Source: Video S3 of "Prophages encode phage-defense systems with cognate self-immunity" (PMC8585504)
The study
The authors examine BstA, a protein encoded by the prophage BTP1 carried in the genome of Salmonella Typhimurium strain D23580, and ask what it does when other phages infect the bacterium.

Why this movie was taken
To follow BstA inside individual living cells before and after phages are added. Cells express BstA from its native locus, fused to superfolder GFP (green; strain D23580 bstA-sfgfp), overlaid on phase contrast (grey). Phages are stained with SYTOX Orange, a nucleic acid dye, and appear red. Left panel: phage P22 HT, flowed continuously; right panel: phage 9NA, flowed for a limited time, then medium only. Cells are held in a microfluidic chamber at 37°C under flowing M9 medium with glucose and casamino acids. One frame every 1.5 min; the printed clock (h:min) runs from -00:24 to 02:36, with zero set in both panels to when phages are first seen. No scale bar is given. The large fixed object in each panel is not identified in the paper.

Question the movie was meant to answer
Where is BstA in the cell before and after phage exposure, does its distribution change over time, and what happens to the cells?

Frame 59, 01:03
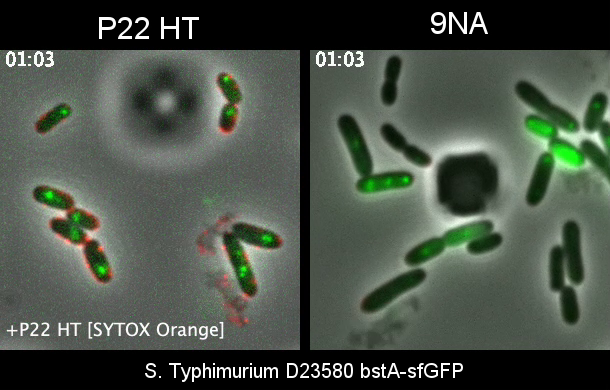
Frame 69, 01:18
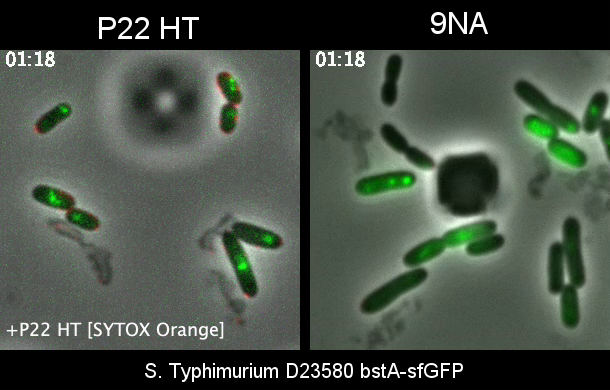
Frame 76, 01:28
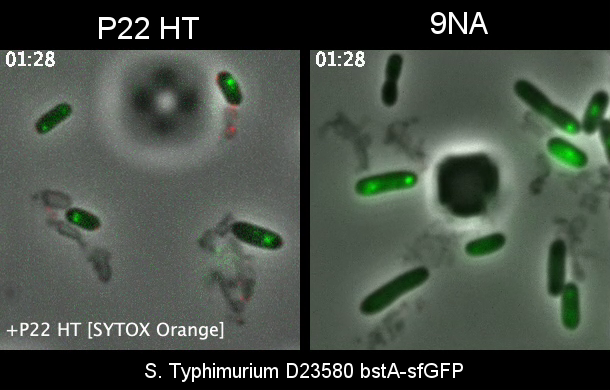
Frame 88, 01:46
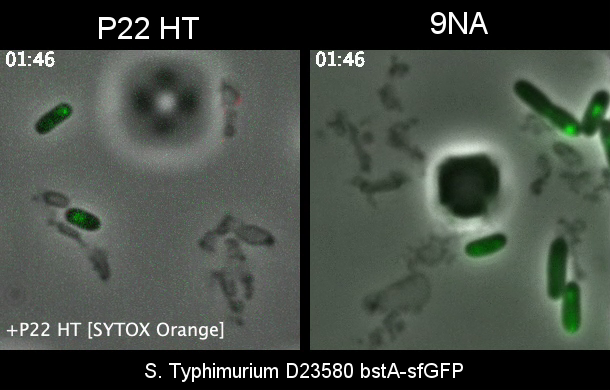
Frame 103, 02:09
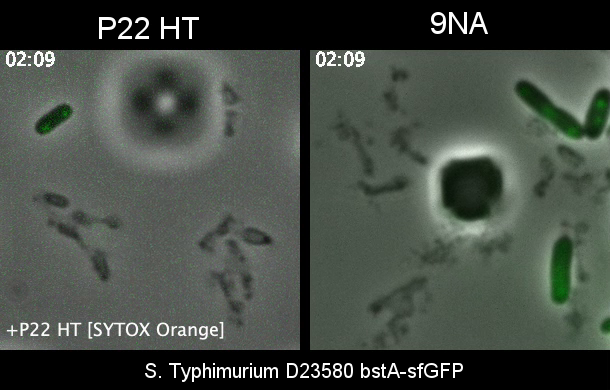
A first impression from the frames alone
BstA brightens in a cell soon after the cell touching it bursts. The short cell below the fixed object is dim at 01:18 and clearly brighter at 01:24, just after the two joined cells beside it lyse. The upper cell of the touching pair stays dim until 01:46, then brightens by 01:49 to 01:54 as its partner bursts. This suggests that lysis of a neighbour changes the survivor: a local burst of phages could infect it, or released cell contents could trigger a response. The rise seems almost too fast for new synthesis and sfGFP maturation after a fresh infection, so an earlier infection, a release-triggered response or added glow must be considered. Only two cases are clear; the lowest cell of the trio had begun to brighten before its neighbour lysed.

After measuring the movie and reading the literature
Cell brightening begins before the neighbour bursts
Two bacteria do become brighter in the phage-defence protein BstA around the time a touching cell bursts, but both (2 of 2) had begun to brighten before the burst named, so that burst did not start the rise, although it may have sped one of them up.

What cannot be tested comes first: only raw GFP, a lysis-blocked phage or laser lysis of uninfected neighbours could settle cause, and none is available.

The first reader saw two Salmonella cells in the 9NA chamber become brighter in BstA-sfGFP just after a touching cell burst, and proposed that the burst changes the survivor. The brightening is real, but in 2 of 2 cells it began before the named burst.

The short cell under the fixed object climbed from 19 to 32 units in the ten frames before its neighbours burst at frame 71, and to 51 by frame 84. With local background removed, a single line fits best, though narrowly. A step appears in the fixed-line traces and again if 10-20% of the neighbour's light is removed as bleed; even then the earlier rise remains.

The upper cell of the pair rose slowly after frame 70, steepened near frame 84, and had about tripled by frame 89, before its partner burst at 90. It then sped up for about four frames beyond its own trend. Across seven cell-burst pairs, three show a clear steepening, three a weak or uncertain one, and one none. That counts against a purely independent course, but most fall at frames 70-71, when released glow raised the background.

A touching cell's burst is not required: four traced cells rose before any cell touching them burst. The short cell visibly carried a stained phage at frames 20-24. I infer staggered infections: late cells brighten while earlier ones are bursting beside them. This is not a strict clock. The interval from rise to lysis is 28-31 frames in three cells, but longer in the short cell, and 43 in the upper cell if timed from its first rise. One double cell lysed without brightening.

Secondary infection stays open for the upper cell, which was flat until a different neighbour burst at frame 70; progeny phage are unstained. The paper saw no secondary infection in BstA+ cells, but with P22 Δc2.

Elsewhere, 0 of 1 survivor in mmc7 and 0 of 2 measured P22 survivors rose after neighbours burst. These controls are few, and a lone P22 cell fluctuates similarly.

The paper reports foci and lysis, and Fig S3C includes this field, but the passages read do not discuss brightness or neighbours. Known lysate effects concern growth and biofilm. The claim that a neighbour's burst triggers the rise is not supported; a speed-up is possible and untested.

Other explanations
1. Secondary infection from an EARLIER burst (about 30% for B; compatible with staggered infection). For: B is flat until D, touching it, bursts at 70, rises after, and lyses 43 frames (65 min) later, near the fastest primary interval (about 17 to 56, 39 frames). Against: C, also touching D, rises about ten frames before D bursts; the paper saw no secondary infection in BstA+ cells, though with P22 Δc2, and 9NA still replicated about 8-fold with BstA-sfGFP (Fig S3A).
2. Burst speeds up a rise already under way, by released contents or extra phages (about 15%). For: B at 90-93, E after 71. Against: A's slope barely changes, E unchanged at 59, 0 of 2 P22 survivors and 0 of 1 in mmc7 rise.
3. Released GFP glow, bleed and lost halo: about 60% that they add to the visual impression or to the steepenings at 70-71; about 10% that they explain the whole. Against: sustained rise to 40-50 inside both cells.
4. Fresh infection by, or trigger from, the named burst: under 5%, since 2 of 2 rose first.

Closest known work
Nearest: PMC8585504 (opened), the source paper: same movie, foci then lysis, neighbours infected after lysis only without BstA; it makes no claim on brightness. PMC7067206 (opened, passages): bstA shares the cI promoter in all 17 conditions; nothing on a phage-triggered rise. PMC13196028 (opened, passages): E. coli lysate speeds growth of survivors; not defence proteins or touching cells. PMC11726461 (opened, passages): peptidoglycan from lysed cells is a danger signal giving biofilm in V. cholerae, over hours. What is left as new is only a possible speed-up after a neighbour's burst in B (and E), unproven.

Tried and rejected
Fixed-line trace suggested a jump in A at lysis; not upheld by mask and transect, unless bleed is 10% or more. B's speed-up as pure continuation of its own trend: only partly holds. A constant onset-to-lysis interval: holds for 3 cells, fails for A and for B timed from its first rise. mmc7 survivor: no step. A lone P22 cell also fluctuates (mean 18 to 38 at frames 68-76, and about 30 at 92-100) with no touching neighbour, so modest rises occur without neighbour lysis and the P22 measure is noisy. Positive control: the measure recovers the rise of A's neighbour (15 to 103) and signal loss at lysis. Searches for 9NA latent period and defence induction by neighbour lysis found no match.

